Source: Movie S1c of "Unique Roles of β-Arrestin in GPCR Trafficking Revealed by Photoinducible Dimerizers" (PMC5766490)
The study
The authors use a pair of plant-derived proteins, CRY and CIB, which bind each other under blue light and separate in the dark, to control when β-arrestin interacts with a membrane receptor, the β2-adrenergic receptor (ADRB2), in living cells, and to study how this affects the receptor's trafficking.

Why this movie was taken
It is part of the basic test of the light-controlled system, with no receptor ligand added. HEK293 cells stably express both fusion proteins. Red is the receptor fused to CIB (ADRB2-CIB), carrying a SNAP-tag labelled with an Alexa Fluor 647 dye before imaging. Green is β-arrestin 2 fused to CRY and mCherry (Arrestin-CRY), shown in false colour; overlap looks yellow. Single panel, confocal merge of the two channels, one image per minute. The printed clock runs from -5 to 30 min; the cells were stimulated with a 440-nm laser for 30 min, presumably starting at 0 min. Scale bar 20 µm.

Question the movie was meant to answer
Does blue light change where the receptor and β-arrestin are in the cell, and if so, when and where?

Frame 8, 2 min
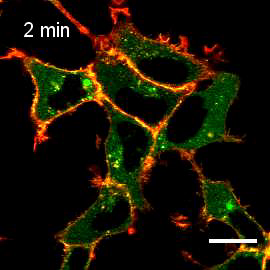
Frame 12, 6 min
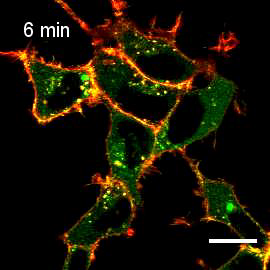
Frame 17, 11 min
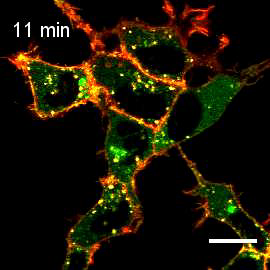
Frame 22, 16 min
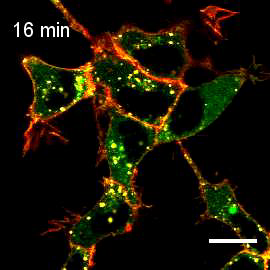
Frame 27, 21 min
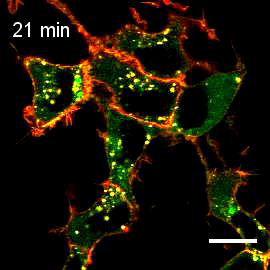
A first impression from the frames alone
Arrestin on the surface appears to peak early and then decline relative to receptor, although the light stays on. Frames: by 2-6 min the borders carry strong arrestin and receptor together. From about 9-14 min the same borders become relatively receptor-rich and beaded, while internal spots stay strongly positive for both. Known: under continuous light the CRY-CIB bond should keep re-forming, so simple binding would give a stable surface plateau. Inference: a limited arrestin pool may be drained onto endosomes, acting as a sink. Alternatively, arrestin-bound receptor may be removed selectively, or receptor may return to the surface without arrestin. If so, internalization would limit itself by using up adaptor, which could explain why uptake levels off by about 15 min with much receptor still outside.

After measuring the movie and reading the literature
Surface arrestin fades roughly in step with receptor
Under steady blue light, arrestin relative to receptor at the cell edge fell in 3 of 6 border regions of one movie and 1 of 4 regions of a second, rose or stayed level in the rest, and barely changed over either whole field, so a general running-out of arrestin is not supported.

The deciding experiment, the surface ratio with endocytosis blocked, cannot be done with these movies, so cause remains untested. What can be tested is whether arrestin falls relative to receptor at the border.

The first reader saw borders turn redder about ten minutes into constant light and suggested that endosomes drain a limited arrestin pool. The plain course of events is in the paper: arrestin reaches the membrane within minutes, then appears as dots inside. The added claim is that arrestin declines relative to receptor.

I measured this on the separate-channel movies of the same cells, with spots masked and nearby cytosol subtracted. In the main field, 3 of 6 border regions show a fall, 2 are level and 1 rises. Of the two named places, the upper-central border falls by about 15% and the leftmost free edge does not fall. The largest drop, at the left/middle junction, has 30-42% saturated receptor pixels and lies beside a bright arrestin mass. Over all borders the late ratio is 0.96 of early: arrestin drops 16%, receptor 12%. Two weak downward trends allow a general fall of about 4-6%, no more. The merged movie's green scale enlarges the impression.

In the second lit field the overall ratio does not fall (1.06 of early), while it drops by half in the dark, so the measure can detect a loss. By quadrant, 1 of 4 falls, 1 is level and 2 rise. Regional differences of 15-25% in either direction thus occur without any field-wide trend.

A draining sink also predicts a shrinking free pool. In the middle cell, whose borders show the falls, spot-free cytosol is level after 3-6 min; it slips about 11% in the upper and lower-left cells and is noisy in the left cell. The paper's own cytosol plot is a plateau, and overall co-localisation holds through 60 min of light. Uptake does not stop by 15 min: spots rise to 30 min, surface receptor falls to 120 min.

Best account (inference, about 65%): near-steady binding, slow joint removal of both proteins, and local geometry and display effects. Against it stand the unsaturated falls of 17-18% at the three middle-cell borders; a small depletion in that one cell is not excluded.

The nearest opened work, V2R under vasopressin, shows a rapid surface arrestin decline after 10 minutes with endosomal gain (PMC10586804). The self-limiting mechanism is not supported here.

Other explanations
1. Endosomal sink draining a limited arrestin pool: about 15% as a minor, cell-specific effect; under 5% as a general cause of self-limited uptake. For: all 3 falling regions touch the same middle cell; free arrestin is roughly halved by light; the green share in spots rises from about 1-3% to 9%; upper and lower-left cytosol slips about 11%. Against: the middle cell's own free cytosol is level; S2 ratio does not fall although spots build up; spot number rises to 30 min and surface receptor falls to 120 min, against uptake levelling off by 15 min.
2. Geometry, saturation and display as main cause of local red-shift: about 60%. For: largest fall at the most saturated junction, beside a bright arrestin mass; neighbours move; non-linear green; S2 regions vary both ways. Against: unsaturated pixels still fall 17-18%.
3. Selective loss of arrestin-bound receptor or return of arrestin-free receptor: about 15%. For: dark recycling exists (Fig 3c). Against: no field-wide fall in S2. Not tested directly.
4. Bleaching: under 5%; means steady after 2 min.
Dyngo4a: Manders stays about 0.40 from 6 to 30 min and rises to 0.48 without it. It mixes surface and spots and cannot decide between these.

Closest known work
Nearest: PMC10586804 (opened at passages). With vasopressin, arrestin at the plasma membrane of V2R cells declines rapidly after about 10 min while endosomal arrestin rises to about 45 min; with a beta2AR tail it stays at the surface longer and does not reach endosomes. Same: surface peak, decline, endosome rise. Differs: agonist-driven, BRET, not given per receptor. Left as new: only an unproven, small, local fall in arrestin per receptor under forced light binding.
PMC5766490 (source, opened): describes the same event; no surface ratio.
PMC5399295 (opened at passages): blocking arrestin-AP2 contact increases V2R-arrestin at the surface and inhibits arrestin traffic to endosomes; same logic as the missing test.
PMC4942582 (opened at passages): BRET trafficking sensors; method.
PMC9681205 (title and opening only).

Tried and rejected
Border ratio without cytosol subtraction: level after 3 min but mixed with cytosol blur, so repeated with local subtraction. Unsaturated pixels only: still falls 17-18% at the three middle-cell borders. My earlier reading that cytosol in S2 falls about 15% was mostly drifting background: after subtracting it, 0.96 [0.94-0.99], so it is no longer used as evidence. My earlier wording 'most of the cell edge' is withdrawn; the count is 3 of 6 falling. Spot stoichiometry rejected because spots are near saturation. A per-cell surface budget was not attempted: junctions hold two membranes. Dyngo4a surface ratio not measurable from four printed time points.

